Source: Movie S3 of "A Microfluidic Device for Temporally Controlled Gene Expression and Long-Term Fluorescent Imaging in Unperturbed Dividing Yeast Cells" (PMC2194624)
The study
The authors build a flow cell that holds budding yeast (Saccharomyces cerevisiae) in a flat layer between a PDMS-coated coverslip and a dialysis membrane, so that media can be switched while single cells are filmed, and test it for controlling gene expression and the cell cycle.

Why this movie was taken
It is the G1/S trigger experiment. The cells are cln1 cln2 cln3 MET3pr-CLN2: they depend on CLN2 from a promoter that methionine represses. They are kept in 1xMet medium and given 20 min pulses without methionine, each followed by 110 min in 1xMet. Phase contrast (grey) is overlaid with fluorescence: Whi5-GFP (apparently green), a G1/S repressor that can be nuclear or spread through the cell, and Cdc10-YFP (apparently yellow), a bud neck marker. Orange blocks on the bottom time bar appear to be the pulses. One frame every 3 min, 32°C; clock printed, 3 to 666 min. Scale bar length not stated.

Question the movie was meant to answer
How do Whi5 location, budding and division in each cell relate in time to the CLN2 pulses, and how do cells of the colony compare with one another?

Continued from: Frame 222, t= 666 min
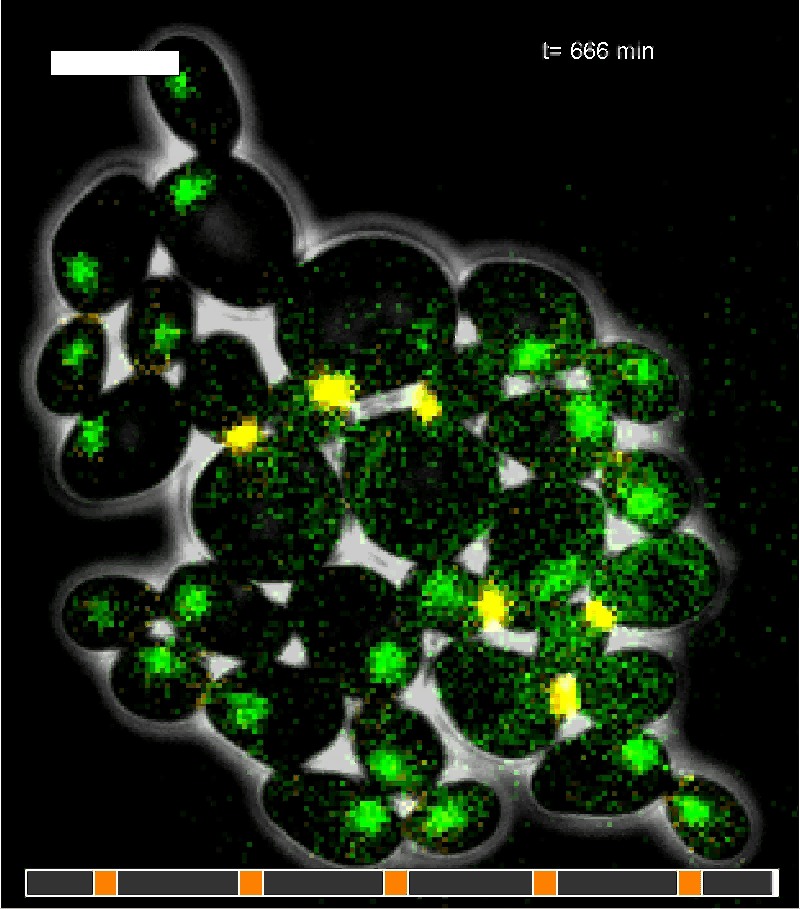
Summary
These yeast cells pass Start when a methionine-free pulse supplies Cln2. Cln2-Cdk1 is known to phosphorylate Whi5, driving it from the nucleus and freeing SBF. The founder was already budding at 3 min, so the first pulse (about 61 min) did not start its cycle, although its stalled bud began to grow just as that pulse began. Whi5 returned to both nuclei at 111 min, the septin band was gone by 120 min, and both cells then waited in G1 with nuclear Whi5, enlarging without budding. Pulses near 190, 320, 452 and 581 min released two, four, eight and sixteen cells. Each time Whi5 left the nuclei roughly 15-30 min after pulse onset, and Cdc10 marked bud sites at about the same time or within minutes, occasionally later. Buds then grew in methionine, so the later cycle did not need supplied Cln2. Whi5 returned in waves at about 267-291, 408-444 and 531-567 min, and from 651 min, usually just before neck Cdc10 disappeared. At 666 min ten of sixteen pairs had lost most or all neck Cdc10, an eleventh was regaining nuclear Whi5, and five remained budded.

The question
The movie answers clearly for pulses two to five: every waiting G1 cell exports Whi5, marks a bud site and enters one cycle per pulse (207-231, 342-360, 468-516 and 597-633 min, from first export to the last bud sites or buds). No waiting cell budded between pulses. Whi5 returns roughly 70-125 min after pulse onset, and septin loss follows within minutes.

Cells are synchronous but not identical: export differs by about 5-15 min, budding by up to tens of minutes, and exit by about 24-36 min. At 606 min fourteen of sixteen have exported Whi5; at 543 min six of eight pairs are exiting.

The answer is partial for the first pulse, for Cln2 levels, which are not seen, and for the last cycle, which is unfinished. The movie has no unpulsed control, so dependence rests here on repeated timing; other work reports that such cells stay blocked before Start in methionine (PMC2797597).

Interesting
First, large vacuolated cells start late in the last two cycles: two alone keep nuclear Whi5 at 606 min, and one of them, the founder, was also last to bud after the fourth pulse. Yet she led after the second pulse and was among the first after the third, so lateness appeared as she grew and aged. The cause is a guess. In the same study's MET3 reporter movie, fluorescence first appears about 18 min after pulse onset and the largest cells switch on with the rest, which argues against slow loss of stored methionine. Diluted Cln2 or an effect of age remains possible; a MET3 reporter and cell volume in this strain would test it.

Second, exit timing is only loosely tied to order at Start. The older daughter budded last in the third cycle yet exited among the first, while the angular cell was first to lose nuclear Whi5 in the fourth but exited last. Some buds regained Whi5 while small. I am fairly confident of the order; spindle and replication markers would locate the variable step.

Third, this strain lacks CLN1 and CLN2, whose positive feedback is reported to make Start irreversible (PMC2797597), yet every cell released here completed its cycle. Progress into the B-type cyclin phase may secure commitment once a 20 min pulse is long enough; shorter pulses, some too brief to release every cell, would show where reversal begins. Differences in dispersed Whi5 brightness across the colony should not be over-read, because the empty medium is brighter on the same side.

